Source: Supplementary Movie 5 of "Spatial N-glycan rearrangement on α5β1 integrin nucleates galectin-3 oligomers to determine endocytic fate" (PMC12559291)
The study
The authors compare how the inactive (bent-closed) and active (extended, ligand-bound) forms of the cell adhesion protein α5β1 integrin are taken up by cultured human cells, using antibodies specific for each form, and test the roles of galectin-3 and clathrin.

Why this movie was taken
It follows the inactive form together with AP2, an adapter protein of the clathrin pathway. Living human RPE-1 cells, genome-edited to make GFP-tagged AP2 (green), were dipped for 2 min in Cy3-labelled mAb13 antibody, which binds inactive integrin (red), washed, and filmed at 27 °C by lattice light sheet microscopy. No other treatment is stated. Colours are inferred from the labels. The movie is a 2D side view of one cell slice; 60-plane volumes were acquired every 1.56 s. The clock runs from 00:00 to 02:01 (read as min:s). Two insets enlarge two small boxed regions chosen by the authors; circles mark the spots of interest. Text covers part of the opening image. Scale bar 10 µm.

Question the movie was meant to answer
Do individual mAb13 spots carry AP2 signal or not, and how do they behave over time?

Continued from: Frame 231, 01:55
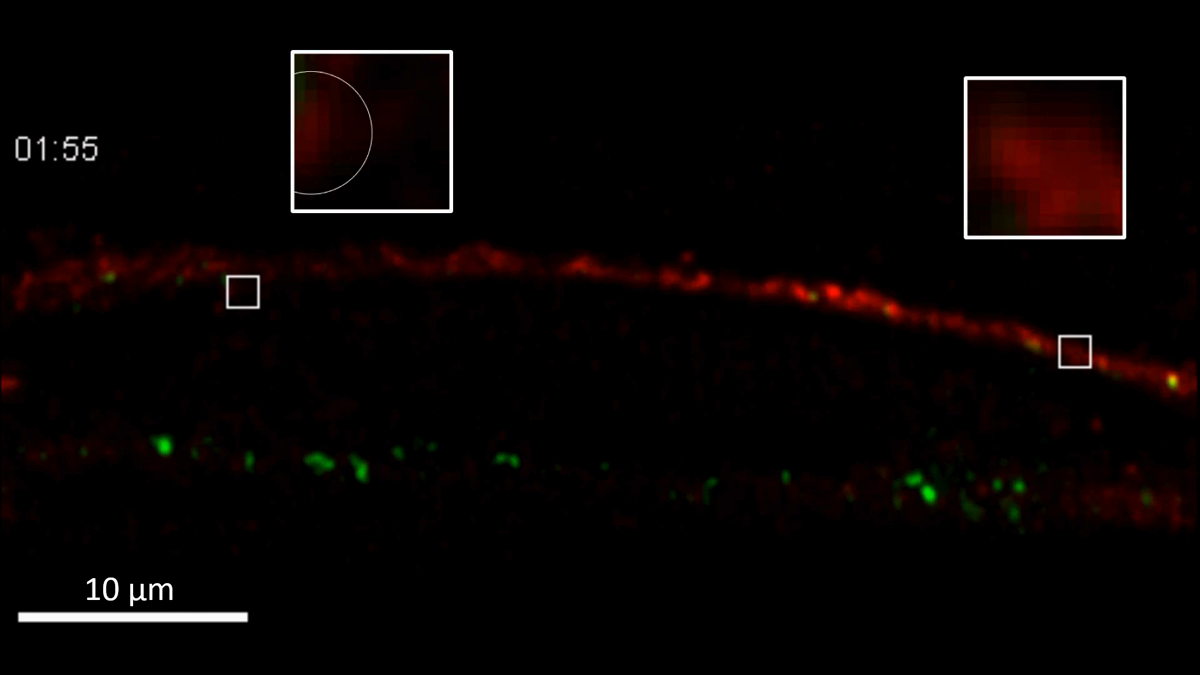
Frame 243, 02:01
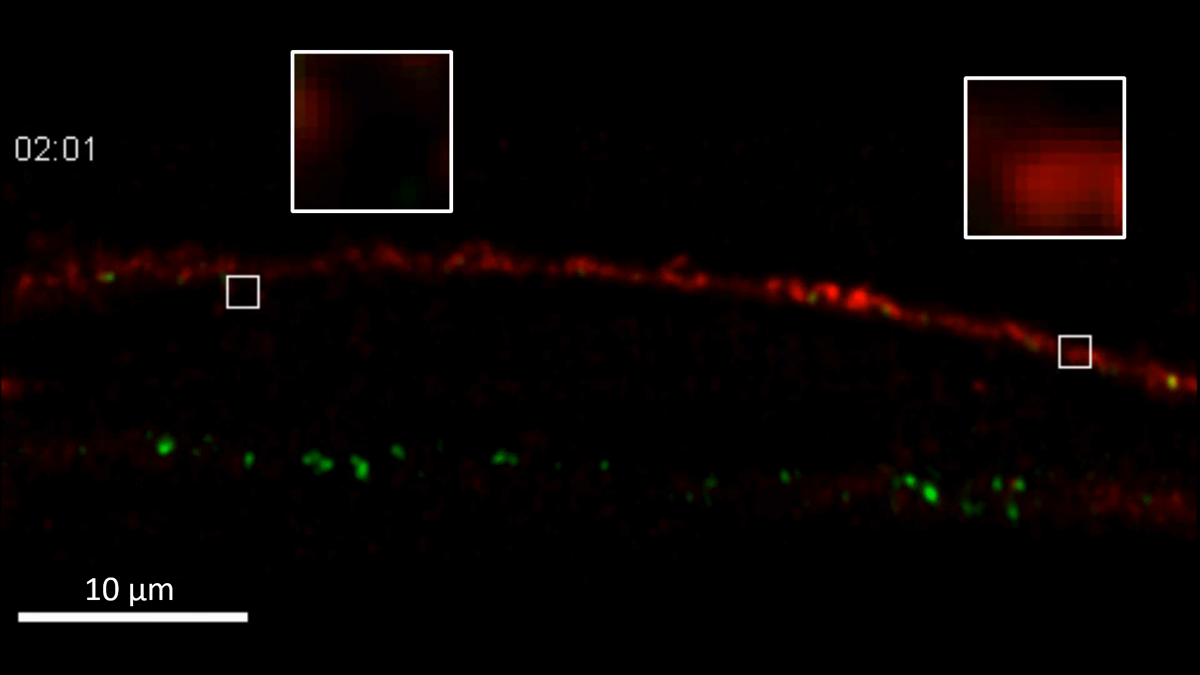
The left inactive-integrin cluster does not continue its shift. It is barely visible at 117 s, returns a little way into the box at 118 s, and is faint at the edge again by 121 s, so the movement looks more like confined wandering, as of a tethered carrier or a fluctuating surface fold. It still shows no clear AP2. The deeper mAb13 spot beside it reappears faintly at 118 s, which fits movement in and out of the slice better than fusion or turnover.

The pit upslope of the right-hand site stays at about a third of its AP2 maximum to 119 s and is lower still at 121 s, while mAb13 over it remains near its earlier level. The coat therefore seems to leave without taking visible integrin with it, though a vesicle could carry off a small part unseen against the membrane label. At the right-hand selected site, mAb13 gathers into a compact patch without clear AP2 at 121 s, but one volume cannot separate clustering from passing membrane label.

A faint mAb13 spot appears about 2.5 µm beneath the upper membrane by 120–121 s, possibly an internal carrier of unseen origin. Overall, mAb13 sites occur both with and without detectable AP2, and the AP2-negative cluster was followed far longer than the selected double-positive one. No complete uptake event was seen.

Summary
Α5β1 integrin binds fibronectin at the cell surface and is continually internalised and recycled. In the clathrin route, AP2 links membrane and cargo to the coat, while other carriers form without it. Across these two minutes most mAb13-labelled inactive integrin stayed along what is probably the upper membrane.

The right-hand selected site carried AP2 and mAb13 together from 00:00. Its AP2 fell early, its integrin lost its compact form by about 00:23, and weak AP2 stayed on until about 00:47. Integrin leaving before AP2 fits an abortive pit or dispersal better than scission. The left mAb13 cluster persisted without sustained AP2 to about 01:55, apart from a gap at 01:11. It stepped from about 0.75 to 1.05 µm beneath the middle of the membrane band at 01:08, then wandered by tenths of a micrometre. A second AP2-free mAb13 spot lay beside it until about 01:33.

A pit upslope of the right-hand site, present from the start, gained AP2 and mAb13 together from about 00:54, then lost most of its AP2 from 01:30 while mAb13 stayed. A crest pit ran its whole AP2 course, from about 00:43 to 01:32, without concentrating mAb13. Bright AP2 clusters persisted on the lower membrane, some dimming by about half. No complete uptake was seen.

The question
The movie answers this partly. Individual mAb13 spots occur both with and without detectable AP2. The right inset at 00:00 shows overlap; the left insets at 00:00, 00:32 and 01:39 show a mAb13 spot without clear AP2, and its faint trace at 01:07 was not sustained. The double-positive spot was compact for only about 20 s, whereas the AP2-negative one was followed for nearly two minutes, moving little. The authors call both endocytic, but neither was seen forming and then entering the cell. Two chosen spots in one slice cannot give the share of each class, and overlap does not prove capture by a coat.

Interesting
First, AP2 is brighter and more clustered on the lower membrane, where mAb13 is sparse. Long-lived clathrin plaques, which in other cells form only on the adherent surface (PMC2731173), could explain the AP2. Integrin there may be active or inaccessible to antibody. In the companion movie of another cell, antibody to the active form marks mostly one membrane, probably the lower one, which favours the first. The asymmetry is clear, its cause uncertain. Labelling both forms and an adhesion marker in one cell, and checking antibody access after fixation and permeabilisation, would test it.

Second, two coated pits on the same membrane treated integrin differently: the upslope one was enriched in mAb13 as AP2 rose, the crest one was not. Pits may differ in adaptors or cargo, or surface label may simply be denser at one place. Confidence is low, with one site each. Tracking many pits in full 3D, aligned to AP2 onset and compared with flanking membrane, would test this.

Third, the AP2-negative cluster moved only about 0.3 µm deeper and then stayed confined. It could be a tethered carrier, a surface fold or successive clusters passing through the slice. Its persistence is fairly secure, its identity is not. An acid wash or surface quenching would show whether it is internal, and clathrin and galectin-3 co-imaging or depletion would probe its route.

